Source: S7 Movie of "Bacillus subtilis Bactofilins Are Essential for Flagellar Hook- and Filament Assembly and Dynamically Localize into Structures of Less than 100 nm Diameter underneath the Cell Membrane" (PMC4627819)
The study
The authors examine two bactofilin proteins, BacE and BacF, in the rod-shaped bacterium Bacillus subtilis. They ask what these proteins do in motility and where they are found in the cell, using gene deletions and fluorescent fusions in live cells.

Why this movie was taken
It compares BacE with the flagellar basal body in the same living cells. The cells carry YFP-BacE (the bactofilin) and FliM-CFP (a basal body marker). FliM-CFP bleaches rapidly, so the authors took one CFP frame, followed by YFP frames at 200 ms intervals; the CFP signal is therefore probably a single still image used as a position reference. The colours are not stated for this movie; in a related figure of the paper FliM-CFP is green and the YFP-bactofilin red, and the same is likely but not certain here. Single overlay panel, 45 frames. No clock or scale bar is seen in the frames checked, and the playback timing is not stated.

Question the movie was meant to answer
Where is the YFP-BacE signal relative to the FliM-CFP signal, and how does this compare from frame to frame?

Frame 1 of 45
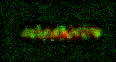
This is a rod-shaped *Bacillus subtilis* cell, or possibly two still joined end to end, whose swimming depends on many flagella anchored along its sides. Each flagellum is rooted in a basal body. FliM forms part of the basal body's cytoplasmic ring, where the chemotaxis signal CheY-P binds and torque passes to the rotor, so FliM-CFP marks the motor bases. Bactofilins such as BacE are small cytoskeletal proteins that, in other bacteria, polymerise without nucleotide and usually sit on the cytoplasmic membrane (PMC12448750), where they scaffold other proteins. The movie asks whether BacE assemblies stay at basal bodies or only meet them briefly.

I take the grainy, patchy signal to be FliM-CFP and the smoother one YFP-BacE, by analogy with the related figure. BacE is now concentrated in one strong assembly near the middle of the rod, beside a strong FliM patch and overlapping it only at the margin. BacE is also concentrated more weakly at two places: about 0.6–0.7 µm along the rod, over the broad FliM patch next to the strong one, and near one pole, over the polar FliM patch. The rest is a dim pool, probably unassembled protein or small, unresolved complexes, and most other FliM patches have no BacE focus. The weak FliM signal makes single patches uncertain as basal bodies, and one frame cannot separate stable attachment from a passing encounter.

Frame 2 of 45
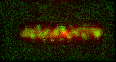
The main BacE assembly holds its place over this step, still near mid-cell and meeting the neighbouring FliM patch only at its margin. If one movie frame is one YFP exposure, about 200 ms has passed. A small protein diffusing freely in bacterial cytoplasm typically travels around a micrometre in that time, so a focus that stays compact suggests BacE held in a larger complex, probably at the membrane. One step cannot tell whether a basal body or something else holds it, or whether it is only moving slowly.

The FliM pattern repeats down to its grain, inside and outside the cell, which supports its being one still image. It therefore maps where basal bodies were at the start and cannot show whether they move with BacE. The BacE signal looks stronger along the rod, but it also rises outside the cell, so this is probably a change in display or background rather than new BacE or recruitment.

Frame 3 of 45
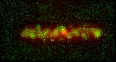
The BacE assembly appears to have shifted slightly across the width of the rod, toward the neighbouring FliM patch, while hardly moving along the cell's length. The peak now overlaps the inner part of that patch more, and the tail that pointed toward the opposite side has shortened. Taking a typical *B. subtilis* width of just under a micrometre, the step is about 0.1 µm. That is far less than free cytoplasmic diffusion would give in 200 ms, and would suit a large complex creeping along the membrane or jittering on a loose tether. Alternatively, BacE units may have been exchanged between two unresolved assemblies, moving the peak without either one travelling.

The greater overlap does not yet show docking at a basal body: the step is below optical resolution, and the FliM image is frozen, so slight cell drift could mimic it, although the dim BacE outline of the rod shows no matching shift. Later frames must show whether BacE stays there or moves back.

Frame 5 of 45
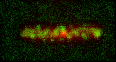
The BacE assembly does not settle at the neighbouring FliM patch. It first moves away across the rod's width by about 0.1 µm, leaving that patch with little BacE overlap. It then shifts only about 0.05 µm, mostly along the rod, and becomes a compact focus just inside the patch, still touching only its margin. The dim BacE outline of the rod shows no matching shift, so drift of the whole cell is unlikely.

The retreat after the earlier approach weakens docking as a reading and favours irregular motion of a large complex. Assuming normal cell width and 200 ms steps, the moves are much slower than free cytoplasmic diffusion. They suit slow membrane diffusion or a loose tether, perhaps to something other than the basal body. Exchange of BacE subunits between unresolved assemblies remains possible, since the focus looked broader midway.

With little net movement along the rod, confinement is plausible, but so few steps cannot establish it.

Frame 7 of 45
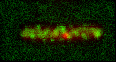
The BacE assembly leaves the FliM patch it had been touching and comes up against a different one, which argues against a lasting hold by either basal body. It first crosses the rod toward the opposite flank, where its peak meets almost no FliM. It then moves along the cell and slightly back inward, so its margin overlaps a smaller FliM patch on that side. The cell outline stays put.

With the same assumed cell width and 200 ms steps, these moves are roughly 0.2 µm each, larger than before and no longer only across the width, so the tight confinement I suggested now looks less likely. A BacE complex diffusing along the inner face of the membrane would fit: seen in projection, movement around the circumference appears as movement across the rod. Subunit exchange between assemblies remains possible. The new overlap could be chance, since FliM patches are numerous and their map is frozen.

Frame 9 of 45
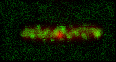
The BacE assembly lets go of the small flank FliM patch almost as soon as it has met it, so that overlap was a brief encounter rather than docking. It edges away by about 0.1 µm and then travels roughly 0.3 µm along the rod, using the same assumed cell width and 200 ms steps. It now lies against the broader FliM patch further along, overlapping its margin, while the patch it left keeps no strong BacE focus.

Unequal steps like these suit random diffusion of a membrane-associated complex better than steady transport, although two steps cannot exclude directed motion. They also weaken the idea of a short tether.

The assembly now looks broader and stretched because it has come next to the weaker BacE patch that has stayed over this broad FliM patch since the start, so the two signals partly merge. Its height above the pool has hardly changed, so nothing suggests that it is losing subunits. The slow decline of the pool in every frame so far is what YFP bleaching would produce, together with the display baseline.

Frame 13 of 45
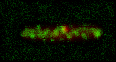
The BacE assembly crosses the rod in one step and then lingers around the strong FliM patch on the opposite flank, probably the one it started beside. The crossing is roughly 0.4 µm, using the same assumed cell width and timing. The focus then slides past the patch's far edge, comes back onto it and slides off again, in steps of about 0.2–0.3 µm. Overlap therefore keeps changing, from nearly centred to marginal.

One large jump followed by back-and-forth steps fits membrane diffusion with a possible brief, weak hold near this basal body, but not firm docking. The lingering could also be chance or geometry: the membrane is seen edge-on at the flank, so movement around the circumference is foreshortened there. That cannot explain the shuttling along the cell's length, although subunit exchange between unresolved assemblies still could.

The focus is compact again, while the weaker BacE patch is left behind in its old place over the broad FliM patch. Two separate BacE assemblies are therefore present, one mobile and one nearly stationary, and the earlier broadening came from their signals overlapping.

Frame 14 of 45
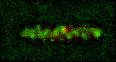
The BacE assembly pauses: it stays at the far edge of the strong FliM patch on the flank, overlapping only its margin, with no shift clearly larger than the flicker in its outline. After steps of about 0.2–0.3 µm around this patch, a near-still interval suggests a moment of slower movement, perhaps a weak, short-lived hold by the basal body, the membrane or something else nearby. BacE also barely moved over its first step, probably beside this same patch, which makes a preferred stopping place slightly more plausible. Still, random diffusion produces occasional very short steps, and movement around the edge of the cell is foreshortened at the flank, so one pause does not show binding.

The BacE focus stays compact, so the complex shows no sign of coming apart. The FliM signal and the background brighten together while the FliM pattern stays the same, so this is display scaling rather than FliM recruitment.

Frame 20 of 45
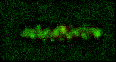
The BacE assembly leaves its pause at once but keeps returning to the same strong FliM patch, so it looks loosely confined here rather than docked. It first jumps inward to the patch's inner side, then goes back to the flank over the patch itself and stays almost still for one step. It moves along the cell to the patch's other edge, between two FliM patches, pauses again, and finally returns along the cell toward the edge it started from. With the same assumptions, steps range from under 0.05 to about 0.3 µm over roughly 1.2 s.

Repeated return strengthens the case for a preferred neighbourhood. So far the assembly has stayed within about half a micrometre along the cell's length, somewhat less than its step sizes would lead one to expect. A weak hold by the basal body could produce this, as could a local membrane barrier or chance. A firm bond would not let BacE visit both sides.

The focus looks brighter at the inward jump and dimmer afterwards, but the pool along the rod rises and falls with it, so this is largely display scaling on top of bleaching and says little about subunit gain or loss. The weaker BacE patch stays where it was, over the neighbouring FliM patch.

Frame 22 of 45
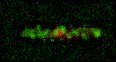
The BacE assembly leaves the flank again, showing how weak any hold by the strong FliM patch must be. It first slips inward across the rod, then moves along the cell into the gap between that patch and its neighbour. Each step is roughly 0.3 µm under the same assumptions. BacE now peaks where FliM is sparse, overlapping mainly the margins of the two patches. It is still in the same neighbourhood, so loose confinement remains possible, but diffusion around the membrane would also produce this path.

The mobile assembly has now come up against the weaker, nearly stationary BacE patch over the neighbouring FliM patch, which is why the BacE signal looks broad and elongated here. Whether the two touch or merely lie at different depths cannot be told at this resolution. The sudden brightening is not recruitment: the pool along the whole rod rises by nearly the same factor in this frame, so display scaling explains most of it.

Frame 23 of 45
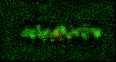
The BacE assembly drifts only a little, moving away from the strong FliM patch without settling on the neighbouring one. Its centre shifts by roughly 0.1 µm, under the same assumptions, partly toward the opposite flank and partly along the rod toward the neighbouring FliM patch. It now overlaps that neighbour's margin more and the strong patch less, and its signal merges with the weaker BacE patch already lying there. This short step after two longer ones suits irregular membrane diffusion within a loosely bounded neighbourhood, and gives no new sign of docking.

The focus looks much fainter, but the pool along the rod fades by almost the same factor, so this is mainly display scaling rather than dispersal. The assembly is no broader than one frame earlier, which also argues that it has stayed together.

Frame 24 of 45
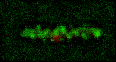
The BacE assembly reaches the opposite flank in one step, leaving the strong FliM patch behind and weakening the idea that it is confined around that patch. It moves roughly 0.3 µm, under the same assumptions, mostly across the rod, while the cell outline stays put. BacE now peaks where FliM is sparse, between two small flank patches that it meets only at their margins, so much of the assembly lies away from any clear basal-body signal in the frozen map.

Ending at the cell's edge suits a complex that has diffused around the inner face of the membrane, and the longer step right after a short one fits irregular diffusion better than steady transport.

The focus keeps almost the same strength across this step, so it has moved rather than dispersed and reformed. A weak BacE signal stays behind over the neighbouring FliM patch, where the stationary BacE patch has been since the start: the mobile assembly passed by it without carrying it along or merging for good.

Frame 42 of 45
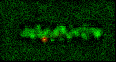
The BacE assembly stays on this flank and wanders along it, so any confinement near the strong FliM patch was at most temporary. It first holds almost still for about 0.4 s in the FliM-poor gap, then slides in steps of 0.1–0.2 µm past the small flank FliM patch. For about 1.6 s it shuttles over roughly 0.25 µm between that patch and the gap beyond, overlapping the patch's edge several times without stopping on it. It then jumps about 0.3 µm farther along, comes part of the way back, and advances again. It ends roughly 0.85 µm from where this stretch began, over about 3.6 s under the same assumptions.

The focus is present in every frame and never moves more than about 0.3 µm in a step, so this is very probably one assembly throughout. Reversals and unequal steps fit diffusion along the membrane rather than transport. Staying at the cell's edge suggests a membrane-bound complex that here moves little around the circumference.

BacE is now centred on a tiny FliM speck barely above background, weak evidence for docking. Its brightness here is mostly display scaling, which flickers between frames. The dim pool has faded steadily, as bleaching and the display baseline would produce, while the weak BacE patch over the broad mid-cell FliM patch is still faintly visible in its old place.

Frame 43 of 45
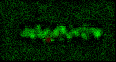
The BacE assembly leaves the tiny FliM speck within one step, so that nearly centred overlap was another brief encounter rather than docking. It moves about 0.3 µm along the flank, back toward mid-cell, with almost no shift across the rod, under the same assumptions. BacE now peaks in a FliM-poor gap between two faint specks and meets only their margins, while the speck it left keeps no BacE focus. It has been in this gap before, so it is revisiting a stretch of membrane rather than exploring steadily onward, as diffusion would produce.

The assembly is as compact as before. It looks much dimmer, but the remaining BacE signal elsewhere in the cell falls by the same factor, so the drop is display scaling and not loss of subunits or defocus. With the pool this faint, BacE no longer outlines the cell well enough to rule out slight drift against the frozen FliM map.

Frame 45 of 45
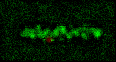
The BacE assembly pauses at the cell flank, in the FliM-poor gap it had just reached. Over about 0.4 s its centre shifts by roughly 0.06 µm, under the same assumptions, and its margin overlaps one faint FliM speck slightly more at the end. Because it slows where FliM is sparse, such pauses do not seem to need a clear basal body. Chance short steps, a patch of slow membrane diffusion, or a loose hold by something unlabelled could all explain this one.

The focus brightens and then dims without spreading, and the first change is matched by the rest of the cell's BacE signal, so it tells of display scaling rather than subunit exchange. A weak BacE signal also persists over the broad FliM patch near mid-cell, where it has been since the start. It is probably a second, smaller and nearly stationary assembly, and since it and the mobile focus are visible together throughout most of the movie, the two have not been confused.

Overall, the prominent BacE assembly meets several FliM patches but stays with none, favouring a mobile complex over a stable basal-body component. The stationary weak patch leaves open that some BacE is held near basal bodies. The frozen FliM map and the single mobile focus limit both conclusions.

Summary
*Bacillus subtilis* swims with flagella rooted in basal bodies, here marked by FliM-CFP. BacE belongs to a family that, in other bacteria, forms membrane-associated polymers and scaffolds. In this cell, one prominent mobile BacE assembly stands above a dim pool, and weaker, nearly stationary BacE patches lie near mid-cell and near one pole. Times assume 200 ms per frame, and distances a rod width just under 1 µm.

The assembly starts beside a strong FliM patch near mid-cell (0 s), reaches the opposite flank by 1.2 s and moves along the rod by 1.6 s. It crosses back to the strong patch by 1.8 s, pauses at its edge (2.4–2.6 s) and wanders around it until about 4.2 s. It then crosses the rod (4.6 s), rests for about 0.4 s, and drifts to and fro along that flank, reaching its farthest point at 8.2 s. It steps back toward mid-cell and pauses where FliM is sparse (8.4–8.8 s).

Irregular steps, from almost none to 0.4 µm with a median near 0.1 µm, and positions at the cell edge suggest a sizeable complex diffusing along the membrane. The apparent coefficient is roughly 0.04 µm²/s, against 3–14 µm²/s reported for GFP in *E. coli* cytoplasm (PMC3182251). Meanwhile the dim pool fades steadily, probably through YFP bleaching and the display baseline.

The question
The BacE assembly lies mostly beside FliM patches or between them, with changing, usually marginal overlap. It starts next to the strong patch (frame 1), sits by a smaller patch across the rod (frame 7), is at the strong patch's edge (frame 14), moves between small flank patches (frame 24) and ends in a FliM-poor gap (frame 45). In the first half it keeps to a FliM-rich neighbourhood; in the second it is mostly where FliM is sparse. Most FliM patches never gain a comparable BacE focus, although a weak stationary BacE patch overlies the broad FliM patch near mid-cell and another the polar one.

The movie answers partly. It shows clearly that the assembly's position relative to the initial FliM map changes, and argues against lasting attachment to stationary basal bodies. Later work describes BacE structures in this species as few per cell and highly mobile (PMC9103452). It cannot exclude brief binding, nor co-movement with a basal body, because FliM appears frozen; in other work about 5% of FliM foci were mobile (PMC12153297). One cell, noisy FliM and assumed channel identities limit generality.

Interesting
1. The BacE assembly alternates between steps and pauses. For its first 4.4 s it stays within about half a micrometre along the cell, around the strong FliM patch, before leaving. This could mean weak binding, a local membrane barrier or chance; longer pauses also occur without clear FliM nearby. Confidence is moderate for the pauses, low for confinement or binding. Test by tracking many foci alongside a photostable basal-body marker, comparing dwell times with simulated diffusion and with cells lacking basal bodies.

2. One bright BacE focus dominates although FliM patches are numerous. BacE may gather into few assemblies per cell rather than one per motor, though dim or out-of-focus assemblies may be missed. Confidence is moderate for this cell, low generally. Test with three-dimensional, single-molecule counting in many cells at native expression.

3. Weaker BacE patches stay in place while the bright assembly roams and even passes one of them. They may be BacE held at basal bodies or at another fixed site. The strong FliM patch has no such patch, which argues against simple leakage of FliM signal, but the overall match between the stationary BacE and FliM is no better than chance would often give. Confidence is high that they stay put, low for what holds them. Test by tracking both BacE populations in cells lacking basal bodies or the partner bactofilin BacF. The frame-to-frame flicker of the bright focus is mostly display scaling and gives no evidence of subunit exchange.

